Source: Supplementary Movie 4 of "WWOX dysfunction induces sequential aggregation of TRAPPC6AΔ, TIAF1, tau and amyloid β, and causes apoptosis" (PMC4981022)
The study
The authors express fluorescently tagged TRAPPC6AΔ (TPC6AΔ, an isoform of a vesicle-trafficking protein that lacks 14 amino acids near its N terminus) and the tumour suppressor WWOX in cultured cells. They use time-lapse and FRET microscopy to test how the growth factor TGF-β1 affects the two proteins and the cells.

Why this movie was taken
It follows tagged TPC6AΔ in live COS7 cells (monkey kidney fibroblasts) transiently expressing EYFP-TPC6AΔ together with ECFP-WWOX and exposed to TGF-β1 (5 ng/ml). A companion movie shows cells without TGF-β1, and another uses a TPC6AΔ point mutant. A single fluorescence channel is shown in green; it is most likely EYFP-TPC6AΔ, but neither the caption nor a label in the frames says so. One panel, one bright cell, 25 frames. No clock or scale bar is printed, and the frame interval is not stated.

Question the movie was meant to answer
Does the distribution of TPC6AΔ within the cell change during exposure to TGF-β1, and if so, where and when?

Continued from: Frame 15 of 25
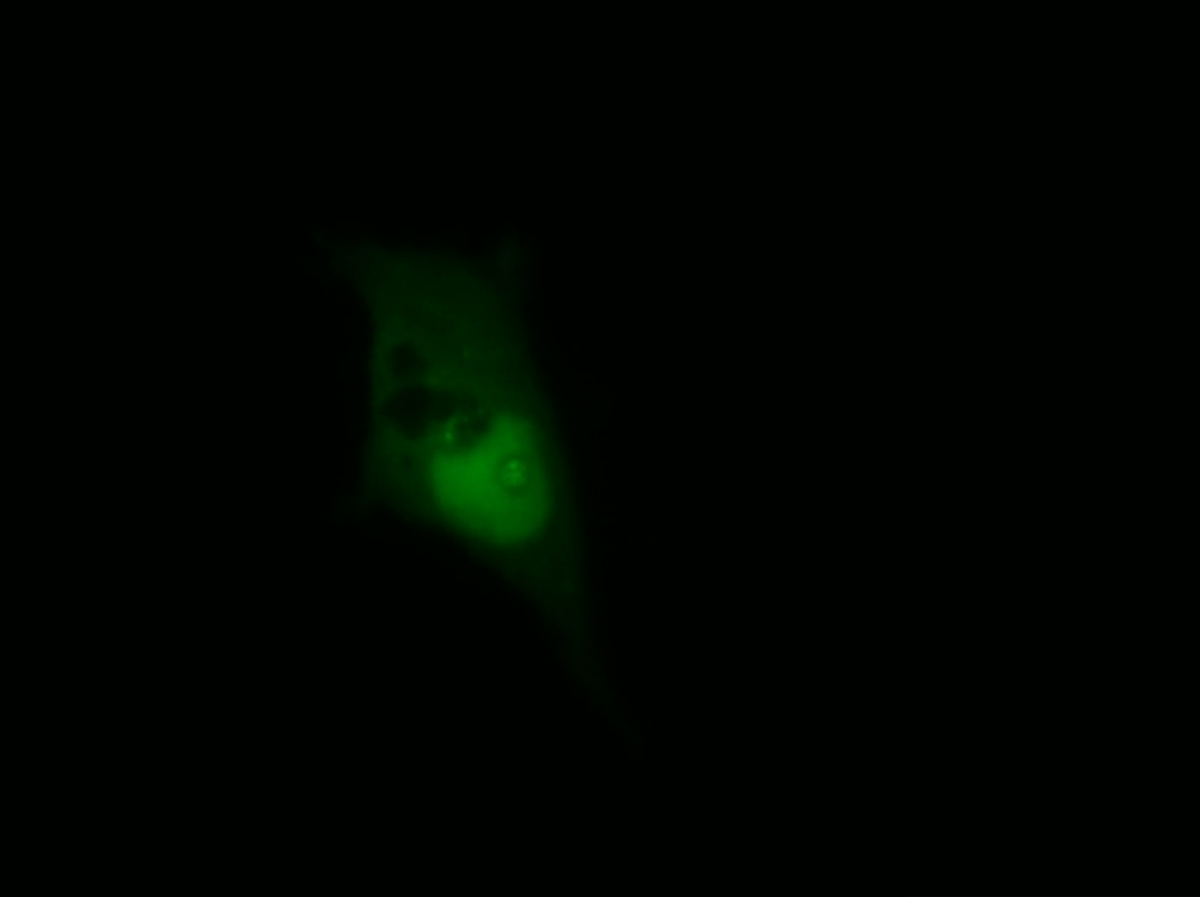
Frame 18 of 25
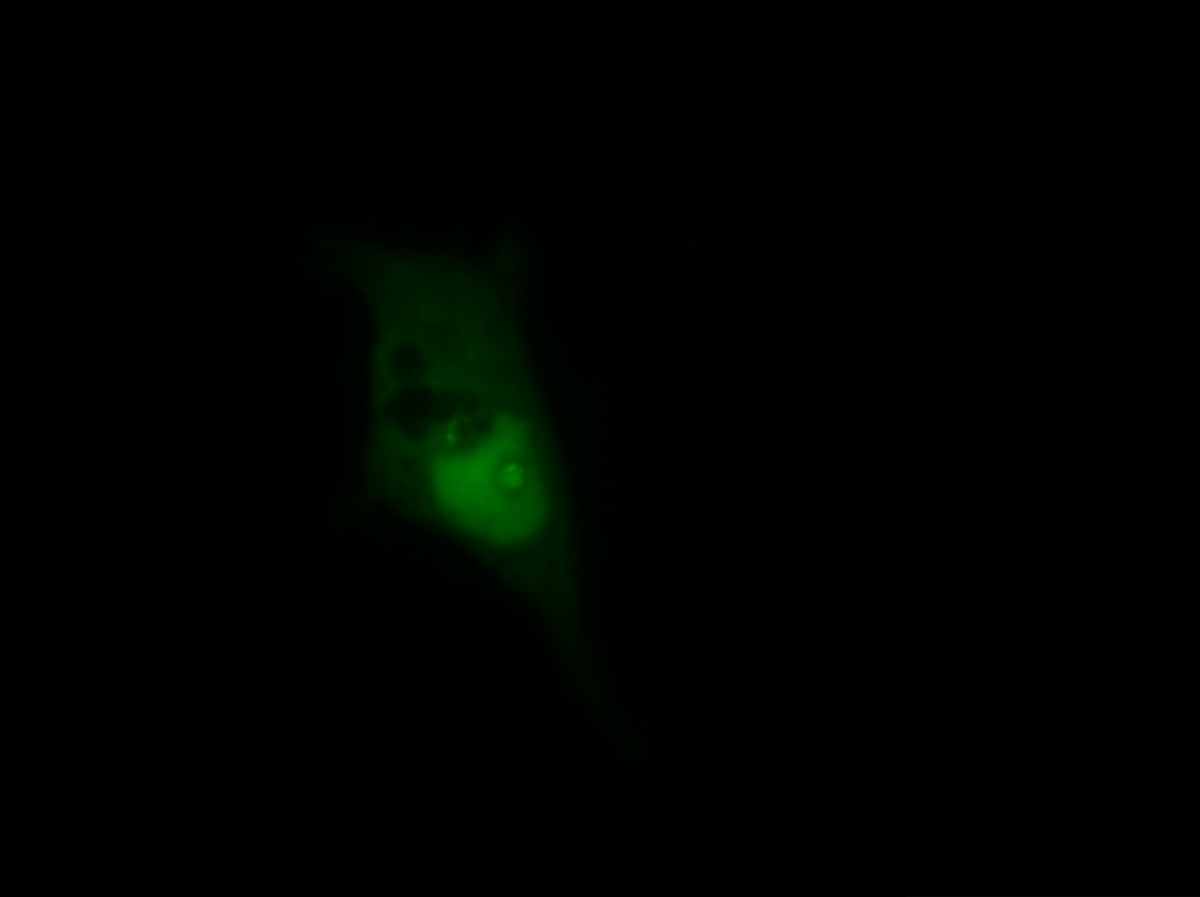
The nucleolus continues to gain the tagged protein, probably TPC6AΔ, relative to the nucleoplasm, at sites it already occupied. The compact body facing the nucleus's upper lobe and the lobed mass beside it keep the places they held at frame 15 and remain distinct, so existing binding sites are filling rather than fusing. The interior now averages about as bright as the adjacent nucleoplasm, up from roughly 0.96 to 1.02, and its brightest sites reach about 1.2 times that level. Its absolute brightness gains only slightly while the nucleoplasm dims, which fits slow net binding against a background of bleaching. The dim rim persists, so the outer nucleolar zone still takes up little.

In other cells, fibrillar-centre components move to the nucleolar edge and form caps when ribosomal RNA synthesis is blocked (PMC11996177). Here the protein stays inside, so that stress response is not established.

The perinuclear puncta change little and the cytoplasm dims slightly, so neither recruitment there nor bulk export is evident. The nucleus and its adjacent flank draw in further, continuing the slow retraction.

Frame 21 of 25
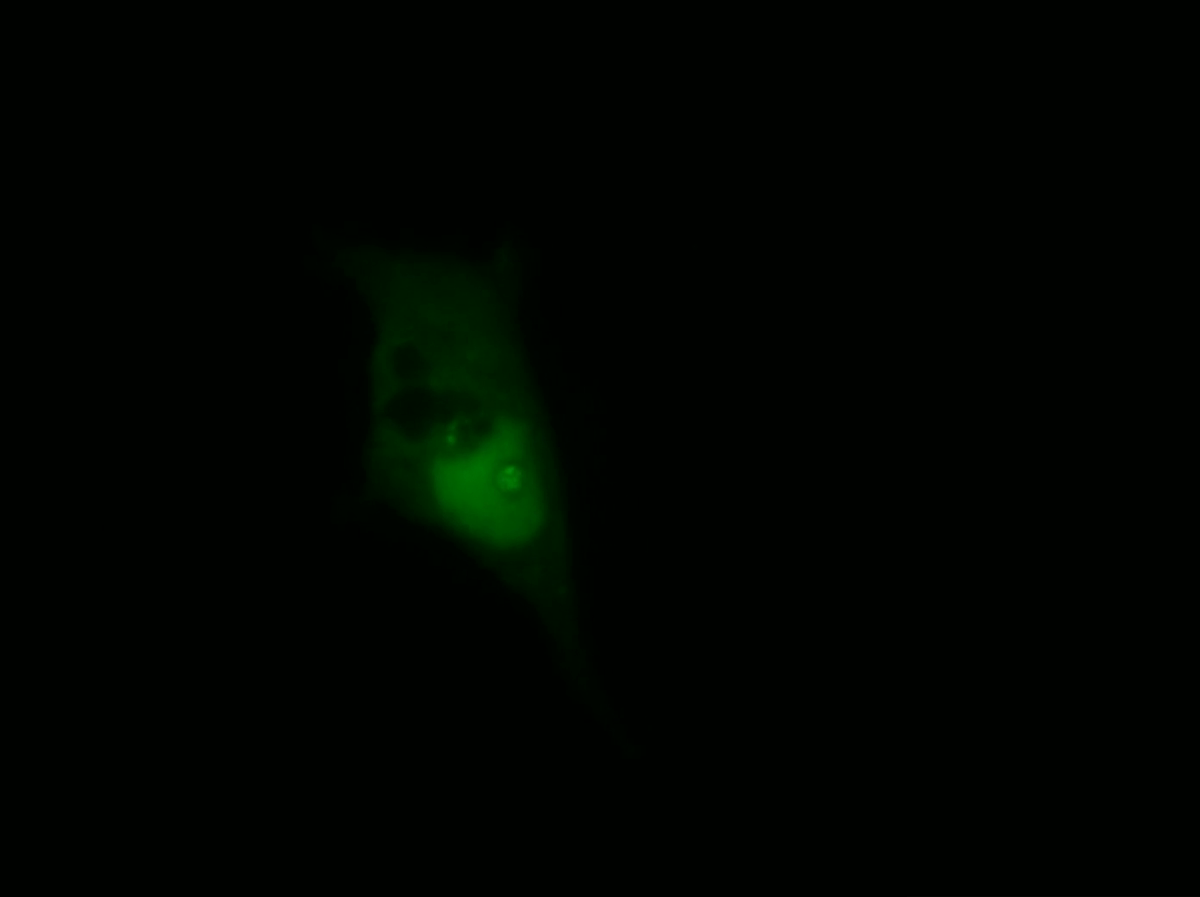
The nucleolus holds the tagged protein, probably TPC6AΔ, at stable internal sites and still gains slowly relative to the nucleoplasm. The bright body and the neighbouring lobed mass keep their arrangement as the whole nucleolus moves with the nucleus, as expected if the protein is bound to nucleolar structure rather than drifting as loose aggregates.

The absolute signal of the interior has stopped rising, but the adjacent nucleoplasm dims by about 6% over these three frames. The interior therefore goes from about 1.02 to 1.06 times the nucleoplasm, and its brightest sites from about 1.2 to 1.3 times. Continued binding from the nucleoplasm could do this, whereas uniform bleaching should dim both pools alike; slightly sharper focus, which also makes the main perinuclear punctum stand out more, could contribute to the peaks. The outer nucleolar zone still takes up little.

The perinuclear arc persists and the cytoplasm does not brighten, so there is no sign of export. The outer side of the nucleus and its flank draw in a little further, continuing the retraction.

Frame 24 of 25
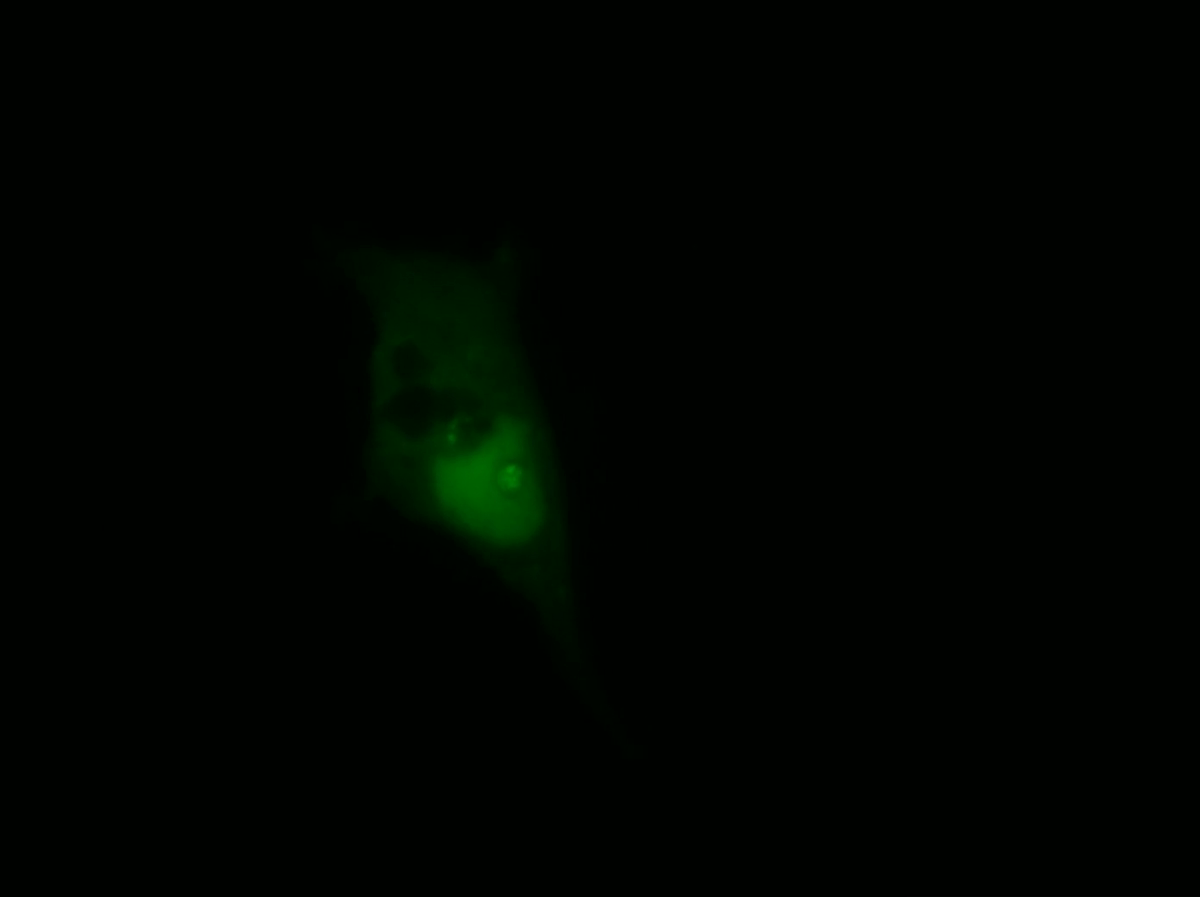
The nucleolus keeps its tagged protein, probably TPC6AΔ, better than its surroundings, so its relative enrichment still creeps upward although its absolute signal has passed its peak. The interior dims by about 3%, while the nucleoplasm, cytoplasm and main perinuclear punctum each dim by about 6–8%. A loss shared by every compartment fits bleaching or a small drop in illumination better than release from the nucleolus or export, either of which should brighten a receiving pool. The smaller loss in the nucleolus fits slow net binding continuing, taking the interior from about 1.06 to 1.10 times the adjacent nucleoplasm, a slower gain than before.

The bright body and its lobed neighbour keep their arrangement. Binding may be approaching balance with release, or the available sites may be nearly filled; photobleaching recovery would be needed to tell a rapidly exchanging pool from an immobile one. The outer nucleolar zone still takes up little protein.

The nucleus and its adjacent flank barely move, so the slow retraction has nearly stopped. Both changes slowing together does not show that they share a cause.

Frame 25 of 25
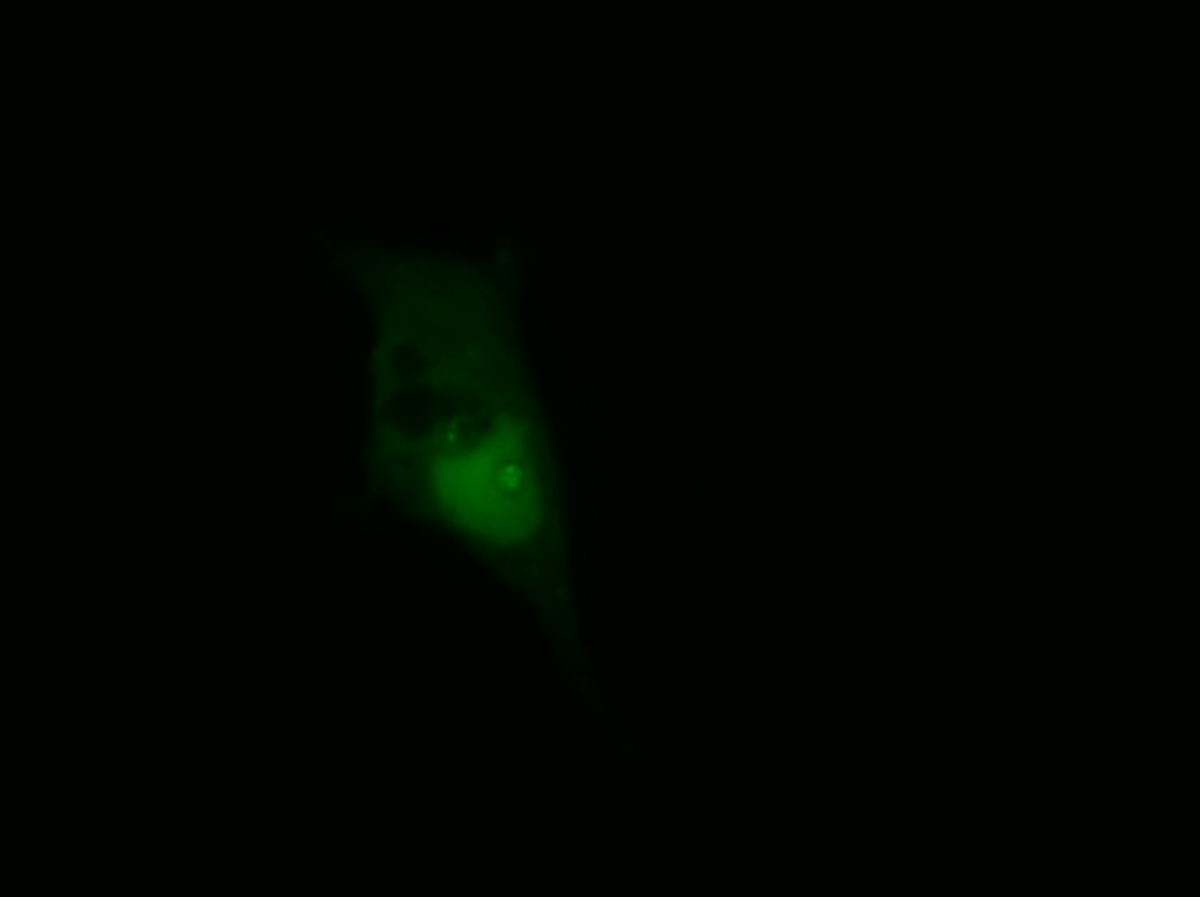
The nucleolus ends the movie with its tagged protein, probably TPC6AΔ, still held at the same internal sites, and no new relocation appears in this last interval. The bright body and its lobed neighbour keep their places within the dim outer zone. They fade slightly along with the nucleoplasm, cytoplasm and perinuclear arc, which again fits bleaching or lower illumination better than release or export. The nucleus and cell flank stay almost still.

Over the whole movie, the one sustained redistribution is within the nucleus: the nucleolar interior goes from about 0.7 to 1.1 times the adjacent nucleoplasm. Foci are clear by frame 9, absolute brightness levels off around frames 16–20, and the relative gain then slows without fully stopping. The probable mechanism is binding to internal nucleolar sites, supplied by a nucleoplasmic pool that stays large. An early refocusing contribution remains possible. This happened during TGF-β1 exposure, but one cell without its untreated control cannot show that TGF-β1, or the co-expressed WWOX, caused it.

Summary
This COS7 fibroblast keeps its tagged protein, probably EYFP-TPC6AΔ, mainly dissolved in the nucleoplasm, with less in the cytoplasm and a few puncta beside a vacuole-like compartment that indents the nucleus. At first the nucleolus largely excludes the protein, at about 0.7 of the adjacent nucleoplasm (frames 1 and 5). Defocus in frames 2–4 and a sharp dimming at frame 5, only partly recovered at frame 6, affect all compartments, so they do not indicate transport. Faint nucleolar texture at frame 6 becomes distinct foci by frame 9. The strongest outshines the nucleoplasm by frame 12, and the sites widen into a compact body and a lobed mass by frame 15. Absolute brightness there levels off around frames 16–20. The nucleoplasm dims faster, so the interior still rises slowly to about 1.1 times the nucleoplasm, and its brightest sites to about 1.3 times, by frame 25. A dim outer zone persists.

The likely mechanism is binding to internal nucleolar sites, supplied by diffusion from the large nucleoplasmic pool. Bulk export is not evident: the cytoplasm dims rather than brightens. Meanwhile the cell flank withdraws, beginning before frame 6, and the nucleus loses about a sixth of its projected area between frames 6 and 25; both movements nearly stop by frame 24. Times are frame numbers only, because the interval is unknown.

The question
Partly answered. The protein's distribution does change during TGF-β1 exposure: a small share concentrates inside the nucleolus. Frames 1 and 5 show it largely excluded, frames 9–12 show foci appearing and brightening, frames 12–18 show them widening, and frames 18–25 show a slowing relative gain. The nucleoplasm remains the largest pool, and no net movement to the cytoplasm or puncta is established. Refocusing may have contributed to the early appearance of foci, but they keep brightening across frames in which the perinuclear puncta do not. Nucleoli stay dimmer than the nucleoplasm in companion Movies 2, 3 and 5, so entry is not a general result of imaging this protein; their frames do not identify the treatments. A later commentary on this study reports that TGF-β1 makes TPC6A and TPC6AΔ shuttle between nucleoli and mitochondria (PMC4650446). This movie agrees with the nucleolar half only. It cannot show that TGF-β1 or WWOX caused the change, because it contains one cell, no untreated control, no marked time of addition and no confirmed channel identity.

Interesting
1. The protein occupies internal nucleolar sites while the outer zone stays dim. It may bind fibrillar centres or the dense fibrillar component, perhaps affecting ribosome production. Ser35 phosphorylation is reported to be needed for nucleolar entry (PMC4650446), but stress is an alternative: ATP depletion sends topoisomerase II into nucleoli (PMC8563764). I am fairly sure of the pattern, but unsure of the compartment, trigger and function. Co-imaging UBF, fibrillarin and nucleophosmin would locate it; FRAP would measure exchange, a Ser35 mutant would test the signal, and nascent rRNA labelling would test function.

2. The nucleus narrows and the cell flank retracts as the nucleolar signal rises. Actomyosin contraction could deform the nucleus, or light stress could drive both changes. Retraction alone is not sufficient, because companion Movies 2 and 3 show strong retraction with the nucleolus still dim. I am confident of the retraction, but unsure of any link. Untreated and reduced-light controls, plus a myosin inhibitor, would separate these causes.

3. The puncta persist as an arc along the vacuole-like compartment. They may be Golgi or endosomal membranes, consistent with TRAPP trafficking, or overexpression aggregates; TPC6AΔ forms cytosolic puncta in COS7 cells when WWOX is silenced (PMC4414138). I am confident that they persist, but not of their identity. Golgi, Rab7 and LAMP1 markers, with endogenous-level tagging, would test this.

